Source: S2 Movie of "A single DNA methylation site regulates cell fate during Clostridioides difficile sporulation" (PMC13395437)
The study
The authors examine how DNA methylation by the enzyme CamA affects sporulation in C. difficile, an anaerobic gut bacterium, including activation of the early sporulation sigma factor σF. In sporulation a cell divides asymmetrically into a larger mother cell and a smaller forespore.

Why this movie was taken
It is replicate 2 of the wild-type condition; other movies in the set show sigF and sigE mutants. Cells from a sporulating culture were placed on an agarose pad with nutrient-rich medium (tryptone, yeast extract, cysteine) in a sealed anaerobic chamber and imaged at 37 °C. Left panel: the membrane dye FM 4-64, in gray. Right panel: the same field, phase contrast merged with FM 4-64 in cyan. No σF reporter is described for this movie. The methods give one frame every 2.5 min, until the field became confluent; the file has 63 frames. No clock or scale bar is visible in the frames supplied.

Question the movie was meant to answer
What do individual cells in a sporulating wild-type culture do after return to nutrient-rich conditions, and does this differ with whether they have divided asymmetrically?

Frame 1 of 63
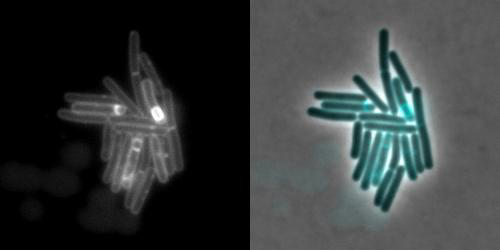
The rods are *C. difficile* cells taken from a starved, sporulating culture, a mixed population in which only some cells have entered the pathway. A cell that commits places a division septum near one pole, separating a small forespore from a larger mother cell. From other work, σF then switches on in the forespore and σE in the mother cell, which engulfs the forespore and helps build the spore. Fresh nutrients now test each cell: those that have not divided asymmetrically should be free to resume growth and medial division, while those that have may be held to sporulation.

At the start both types seem to be present. Most of the roughly twenty cells show only an even, dim FM 4-64 outline with no polar septum, and the long uppermost cell carries a crossband near its middle, probably a vegetative septum. A few have intense membrane signal near one pole: a very bright short compartment in one cell, a bright cap in a cell of the left-hand group, and paired crossbands near the end of a lower cell. These are probably forespores at septation or during engulfment, since extra membrane layers take up more dye, though a damaged cell could also stain brightly. No cell contains a phase-bright spore, so any sporulation under way is still before that late stage. σF activity itself is not reported here.

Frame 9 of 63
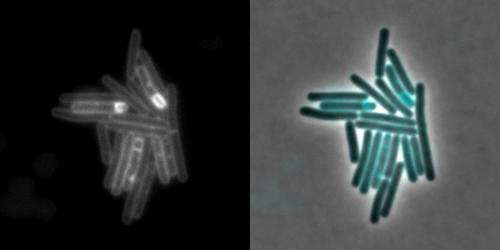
The cells without polar septa are resuming growth, while those with forespores change much less over these roughly 20 minutes. The outer cell of the left-hand group and the long cell on the right flank each lengthen by nearly a fifth, and the lowest pair also pushes outward. Nutrients are probably allowing wall synthesis to restart, with no obvious new septa yet.

The uppermost cell's crossband was indeed a division septum: the two sisters stay end to end at first, then abruptly come apart at that site, and the lower one swings aside between its neighbours. Wall hydrolysis at the septum probably freed them, with pressure from crowded, growing cells helping to push them apart.

Sporulation also moves forward despite the nutrients. In the left-hand sporulating cell the bright FM 4-64 cap is a curved septum with two short arms, and the arms lengthen toward the pole, as expected when mother-cell membrane migrates around the forespore in engulfment. The very bright compartment and the lower cell's paired crossbands persist. The two bright forespore-bearing cells lengthen by only about a twentieth and do not reopen their polar compartments, but the interval is too short to establish commitment. No phase-bright spore has formed.

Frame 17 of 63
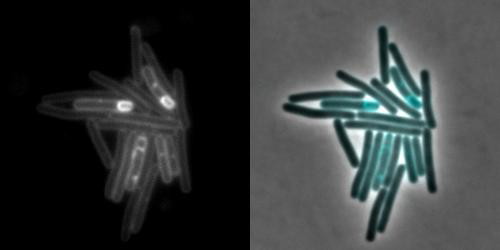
The two fates are now diverging: cells without polar septa are elongating and completing divisions, while cells with forespores barely lengthen. After 40 minutes the outer left-hand cell is nearly half as long again as at the start, against less than a tenth for either bright forespore-bearing cell, and the expansion of the growing cells splays the cluster outward. The long right-flank cell bends near its middle, then parts into two sisters within a few minutes. A septum was probably already there, hidden where the central cells abut it, and pressure from their growth may have helped wall hydrolysis snap the sisters apart.

The growing cells' FM 4-64 outlines dim relative to those of the forespore-bearing cells, consistent with new membrane diluting the dye, though bleaching may contribute.

In the left-hand sporulating cell, engulfment advances visibly. The two membrane arms grow around the forespore, and the polar side, at first much dimmer than the septum, brightens until the outline is almost a closed ring. This is what mother-cell membrane meeting at the far side of the forespore should look like, although final membrane fission cannot be resolved. The other polar compartments persist, and none is phase-bright.

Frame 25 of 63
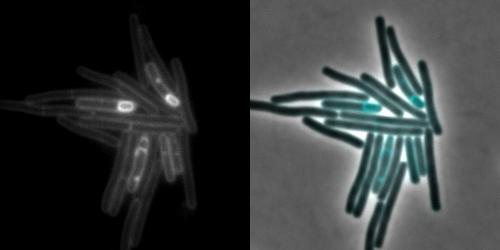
The growth difference between the two cell types is now much clearer. Cells without polar septa keep elongating, several by roughly a fifth to a third in 20 minutes, while the left-hand and upper-right forespore-bearing cells hold nearly the same length. The growing central pair abuts the outer left-hand cell, so that cell travels outward both by its own elongation and by being pushed. The short rod beneath lengthens and swings from steep to nearly parallel with the pair, fastest in the last few minutes, probably levered by its growing neighbours.

No sisters separate, but the first new septa are starting: faint FM 4-64 crossbands appear near the middle of a central rod and, in the last few minutes, of the two outer left-hand cells. The growing cells have therefore moved from regrowth to dividing within about an hour of the nutrients arriving.

The left-hand forespore's membrane closes into a complete bright ring early in this interval and stays closed, so the mother cell has probably finished surrounding it. Fission itself is not resolved, and no spore is phase-bright.

The short, dye-rich cells beneath the central pair's inner end do not lengthen, although their polar septa are unclear. They may be early sporulating cells or simply slow to recover, so lack of growth alone does not prove commitment.

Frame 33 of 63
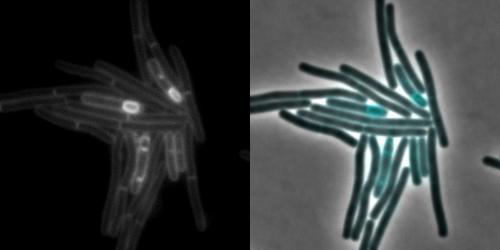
The growing cells are now well into a round of division, while the forespore-bearing cells still neither lengthen appreciably nor divide. The crossbands in the two outer left-hand cells and the central pair sharpen, and new FM 4-64 bands become clear near midcell in the short rod beneath them, one upper-left rod and an inner lower-left rod, then in the uppermost cells and the lower right-flank cell. These are probably vegetative septa, assembled once the cells had grown long enough. Their sisters still move as single rods, so wall splitting has yet to follow.

Elongation continues alongside septation. The lower-left rods, their inner ends against the central pair, bow apart around the non-growing lower sporulating cell, probably buckling under confined growth.

The left-hand forespore keeps its closed ring and is somewhat longer than when the ring first closed, while its cell holds its length, so change is confined to the developing spore. No spore is phase-bright. The lower sporulating cell keeps a small ring-like compartment with a flat crossband at one pole, without membrane spreading around it, plus a focus near the other end; it may be stalled before engulfment, or a two-septum (disporic) cell. The short dye-rich cells still do not lengthen; their crossbands lie nearer midcell, so slow recovery remains as plausible as sporulation.

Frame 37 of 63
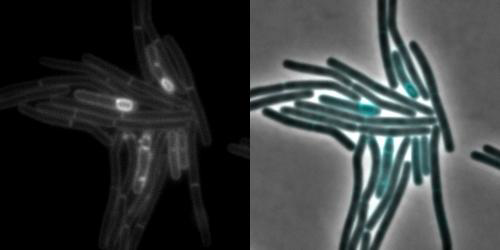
Septation is spreading among the growing cells while the forespore-bearing cells stay at a constant length. The upper of the two upper-left rods, which earlier lacked a crossband, now gains one. Its lower neighbour, already septate, develops a notch at its crossband over the last few minutes, so wall constriction or splitting probably begins some 20 minutes after its septum first appears. No sisters swing apart in these 10 minutes, so septation still runs ahead of separation.

Elongation is steady: the left-hand rods extend outward, the lower-left rods bow further, and cells from outside advance into view from the right. The upper-right forespore-bearing cell moves without lengthening, so its neighbours are probably displacing it.

Both bright forespores keep closed outlines. In phase contrast the left-hand one remains darker than its mother cell, while the upper-right one, dark until now, begins to show a slightly paler centre inside a dark rim. That is the first hint of maturation beyond engulfment, still far from phase-bright.

Small FM 4-64 foci appear at the inner poles of the rods beside the lower sporulating cell and change number and position from frame to frame, which fits loose membrane material better than a fixed polar septum.

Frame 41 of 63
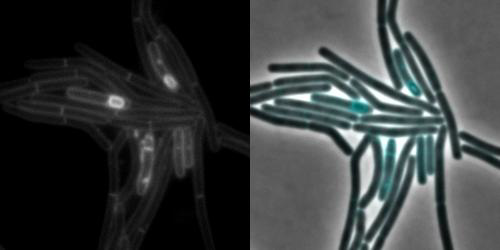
The growing cells are now moving from septation into wall splitting, while the forespore-bearing cells still neither lengthen nor divide. The bowed inner rod at the lower left folds sharply at its septum, and its sisters come out of line over these 10 minutes. Hydrolases have probably weakened the shared wall there, so the load stored by confined growth could finish the break. Notches also deepen at the septum of the lower upper-left rod, where the central pair meets the left-hand rods, and at crossbands in both right-flank cells, so more sisters are close to parting.

Some cells are already starting another division cycle. New FM 4-64 crossbands form halfway along an upper-left sister and a left-hand sister, one of them while it is still end to end with its partner, so septation does not wait for separation. Elongation continues, and the two rods from outside reach the right-flank cell, closing the free space.

Both bright forespores keep closed outlines and are displaced with their cells. A dim outline now lies beyond the left-hand forespore's outer end, as expected if it sits wholly inside the mother cell. Its interior is still phase-dark, whereas the upper-right one keeps a slightly paler centre within a dark rim. The loose foci beside the lower sporulating cell persist without forming a septum. The short dye-rich cells still do not lengthen.

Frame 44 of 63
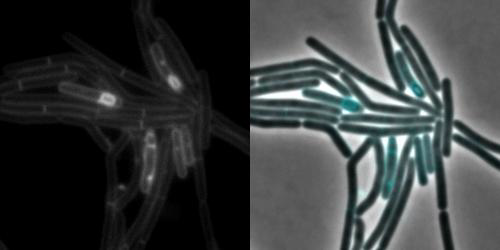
The growing cells are now completing separation, while neither bright forespore-bearing cell measurably lengthens or divides in these 7.5 minutes. At the right flank, a notched rod gives way at its septum within one 2.5-minute step: the lower sister swings upright and the upper one stays in line. Such an abrupt break after gradual notching suggests that hydrolases thin the shared wall until the crowded neighbours' push finishes the job. The lower right-flank cell and the outermost left-hand rod also show deepening gaps at their septa, but their sisters remain end to end. The inner sisters of the central pair gain midcell crossbands, so second-round septation is spreading.

The left-hand rods keep extending outward, carrying the left-hand sporulating cell with them. The upper-right forespore is now changing in phase contrast: its centre has become at least as pale as ordinary cell cytoplasm, ringed by a dark rim. This is a phase-grey forespore, so development continues in the presence of nutrients. The left-hand forespore stays mostly phase-dark. The short dye-rich cells tilt without growing.

The foci beside the lower sporulating cell disappear as a small FM 4-64 particle appears and drifts back and forth in the nearby gap. Shed membrane material fits best, though I cannot trace its origin.

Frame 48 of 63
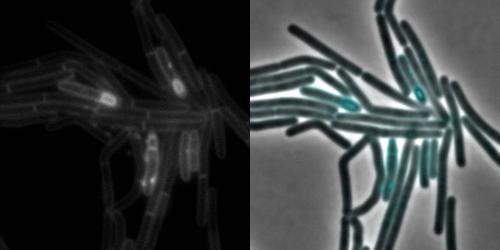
The growing cells are completing separation and packing side by side, while neither bright forespore-bearing cell measurably lengthens or divides. At the lower right flank, the end-to-end sisters slip out of line within 2.5 minutes, then overlap as the upper one advances. The outermost left-hand sisters do the same. Once hydrolases have cut the shared wall, continued growth probably pushes the freed poles past each other. The upper lower-flank sister also shows a crossband near midcell, so the next septum seems to form before or while its last division finishes. Gaps open at septa in the long upper-left rod and in a rod beside the upper-right sporulating cell.

The upper-right forespore is maturing. It is now a smooth oval whose phase-grey centre is clearly paler than the mother cell's cytoplasm and sharply bounded by a dark rim, though still darker than the surrounding pad. The left-hand forespore follows behind, its interior just beginning to pale within its own rim. FM 4-64 falls over the same period, so the paling is a real gain in refractility and not dye overlay. The short dye-rich cells still do not lengthen.

The drifting FM 4-64 particle vanishes from the gap as a second focus appears at the lower sporulating cell's side; it has probably lodged there, so this is not evidence of a new septum.

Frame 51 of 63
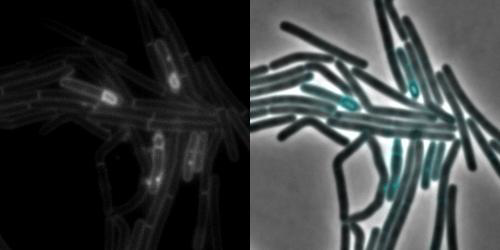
The growing cells are now separating in more places and filling the gaps between them, while neither bright forespore-bearing cell measurably lengthens or divides. The long upper-left rod, already notched, stays in line at first, then breaks within one 2.5-minute step, and its sisters slide past each other. This matches the earlier pattern: hydrolases probably thin the shared wall slowly, then growth against crowded neighbours finishes the break. Its outer sister already carries a faint crossband, so the next division cycle has probably begun. By contrast, the notched rod beside the upper-right sporulating cell stays in line between its neighbours. A gap also opens toward the outer end of another upper-left rod, and the lower right-flank sisters overlap further. The inner end of a lower-flank rod reaches the central pair, closing another space.

The upper-right forespore keeps brightening in phase contrast: its centre is now far paler than any cell cytoplasm and approaches the brightness of the bare pad. The left-hand one has become phase-grey, with a distinct pale centre inside a dark rim. Both mother cells are displaced passively.

The short dye-rich cells tilt without lengthening; one gains a small FM 4-64 focus at its side, which is not a recognizable polar septum.

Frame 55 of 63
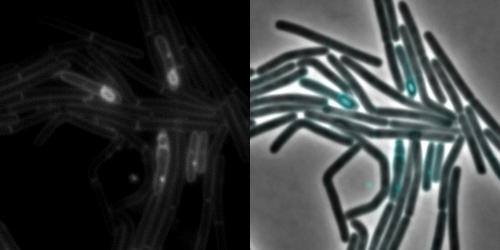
The growing cells are finishing another wave of separations, while neither bright forespore-bearing cell measurably lengthens or divides. Notches in the upper central rod, the paired lower-flank rods and a lower right-flank rod deepen into gaps at their septa over these 10 minutes. Most of these sisters stay nearly in line, probably because packed neighbours brace them even as hydrolases split the shared wall. The bowed outer lower-left rod, with less support, parts from the cell below it within about 5 minutes, and its freed end slides past. The inner rod's bend sharpens as confined growth continues. The exposed upper-left rod also lengthens clearly, so nutrients still support growth.

The upper-right forespore's centre has now become as bright as the bare pad, with a dark rim around it: it is turning phase-bright. The left-hand forespore is close behind. In other work on C. difficile this change normally accompanies synthesis of the spore cortex [PMC3789829], so these cells are probably building spores while their neighbours proliferate. The short dye-rich cells still do not lengthen.

The FM 4-64 particle that had lodged beside the lower sporulating cell comes loose and drifts into the enclosed gap, so any attachment was temporary; the focus within the sporulating cell is separate and remains.

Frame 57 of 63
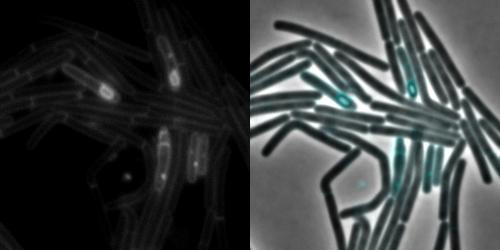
The growing cells keep finishing divisions and sliding into tighter alignment, while neither bright forespore-bearing cell measurably lengthens or divides in these 5 minutes. The bent rod beside the left-hand forespore gives way where it meets the central group: its sisters first narrow at the junction, then show a clear gap. A similar gap opens in the long rod on the upper-right edge. Both fit completion of wall hydrolysis at septa, with bending or pushing by growing neighbours probably helping.

At the same time, the wide gap between two end-to-end left-hand rods narrows, and the arched upper-left rod swings flush against its neighbour. Continued elongation is probably closing these spaces.

The left-hand sporulating cell tilts as its neighbours shift, so its movement looks passive. Its forespore has now caught up with the upper-right one: in both, the centre matches or slightly exceeds the brightness of the bare pad inside a dark rim, so both are crossing from phase-grey to phase-bright. The short dye-rich cells remain unchanged, leaving their state unresolved.

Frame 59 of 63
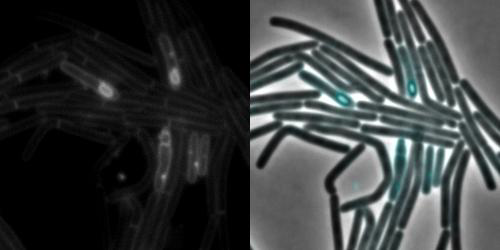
Freed sisters are now sliding past one another as the growing cells elongate, while both bright forespore-bearing cells keep their length and undivided state. Among the left-hand rods, a central cell moves outward steadily over these 5 minutes. Its pole, which met the next rod nearly end to end, now overlaps that rod's side. The rod below slides the same way, whereas the pair above stays end to end as it shifts. Once hydrolases have cut the shared wall, neighbouring poles can apparently slip apart under growth pressure.

The bent rod bordering the enclosed gap shows a sharper notch just below its bend and kinks there. This is probably a septum being split where bending concentrates stress, but the sisters still touch.

The left-hand sporulating cell is carried outward passively, yet its forespore keeps maturing. Both forespores now have centres brighter than the bare pad, bounded by dark rims and still held inside their mother cells, so they can be called phase-bright. Access to nutrients has therefore not stopped their development. The short dye-rich cells again do not lengthen and show no such change.

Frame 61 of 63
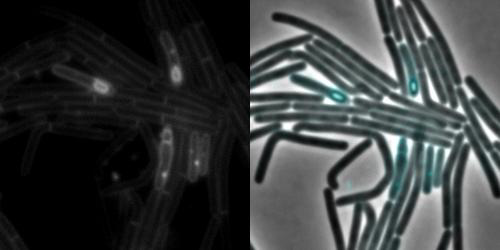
The growing cells are still splitting septa and packing together, while neither bright forespore-bearing cell measurably lengthens or divides. The bent rod beside the enclosed gap holds together at its notch for one frame, then breaks within the next 2.5 minutes. Its sisters' poles jump out of line, which supports the earlier reading of a septum weakened by hydrolases and released by bending stress.

Among the left-hand rods, the freed central cell keeps sliding outward past its neighbours, probably driven by growth from the crowded centre. The uppermost long rod folds down flush onto the rods below it, removing the space between them.

The left-hand sporulating cell is carried outward and tilts into line with the central rods, again without lengthening, so access to nutrients has not visibly restarted its growth. Its forespore and the upper-right one stay phase-bright, with centres about a third brighter than the bare pad inside dark rims. The two forespores, which differed in stage at the start, now look much alike.

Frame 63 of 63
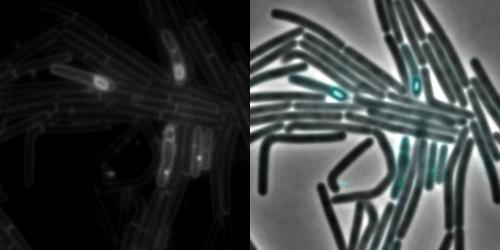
The growing cells keep splitting septa and crowding over one another, while both bright forespore-bearing cells end the movie undivided and no longer. The uppermost left-hand rod opens a clear gap partway along, probably as hydrolases finish cutting a septum. In the packed centre, a rod's pole darkens where it meets its neighbour and stays dark, probably because growth has forced one cell over or under the other. The sisters freed beside the enclosed gap slide further apart, and the hooked rod nearby swings round.

Both forespores end as phase-bright ovals with dark rims inside their mother cells, the left-hand one now about half again as bright as the bare pad. Neither has been released, so full maturation and resistance are not shown.

Over about 155 minutes, then, cells without polar septa grew and divided, some starting another round, while the two with clear forespores did neither and instead carried sporulation forward, from engulfment to refractility in the left-hand cell. This is direct support for commitment once the forespore is formed and being engulfed, though few cells are seen, the lower cell's polar compartment never advanced, the short dye-rich cells stay ambiguous, and σF's role is untested here.

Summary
In a starved *C. difficile* culture, some cells divide near one pole to form a forespore and a mother cell, while others have not entered this pathway. After return to nutrients, cells without polar septa elongated by nearly a fifth in 20 min and by up to half in 40 min, as wall synthesis resumed. A few sisters with septa already in place came apart within the first 40 min. FM 4-64 showed the first new midcell septa at about 50–60 min and many by 80 min. Sisters stayed end to end while notches deepened, then often came apart within one 2.5-min step from about 100 min onward, probably as hydrolases weakened the shared wall and crowded growth supplied force. Some sisters began another septum at about 100 min, and by 155 min the cells were tightly packed.

Two cells with bright forespores lengthened by only about a tenth, mostly early, never divided, and were carried passively by neighbours. Sporulation nevertheless advanced inside them. In the left-hand cell, membrane arms grew around the forespore and closed into a ring by about 40–45 min. The upper-right forespore became phase-grey at about 105–115 min and the left-hand one at about 125 min; both reached the brightness of the bare pad at about 135–140 min and were phase-bright by 145 min. In other work, phase-brightness normally accompanies cortex synthesis [PMC3789829].

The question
For this field, the movie answers fairly clearly. Most cells without a polar septum resumed vegetative growth and division, whereas the two with clear forespores did neither and continued to phase-bright forespores despite the nutrients. Frames 1, 17 and 21 show engulfment closing, frames 41, 51 and 63 show refractility developing, and frames 44 and 57 show separations among growing neighbours. Continued development is stronger evidence for commitment than lack of growth alone.

It has limits: few cells had divided asymmetrically, both informative forespores were at or past septation with engulfment under way, and no spore was released. A lower cell with a polar compartment barely grew but also never visibly engulfed or brightened. The short dye-rich cells stayed the same size without clear polar septa, so non-growth was not exclusive to forespore-bearing cells. With no σF reporter, this movie alone cannot test σF's role.

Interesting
1. The short dye-rich cells neither grow nor show a clear polar septum (frames 1–63). They could be committed before visible septation, dormant, slow to recover or damaged. Non-growth is clear, its cause unknown. Early sporulation reporters, a viability dye and longer imaging would help.

2. The lower cell keeps a small compartment with a flat crossband at one pole, plus a membrane focus near the other end (frames 1, 33, 63), yet shows no engulfment or refractility. It may have stalled after polar septation, or be disporic, a form seen in *sigF* and *sigE* mutants [PMC3789829], here in wild type. I have moderate confidence in the stall and low confidence in a second septum. Super-resolution membrane imaging with σF and σE reporters and a DNA stain could test this.

3. Sister cells notch gradually, then snap apart, often where rods are bent (around frames 44 and 61). Stress may complete hydrolase-weakened septa. Abruptness is well supported at this frame rate, the mechanism less so. Compare sparse and confined cells, and mutants lacking septal hydrolases, with faster imaging and a fluorescent wall label.

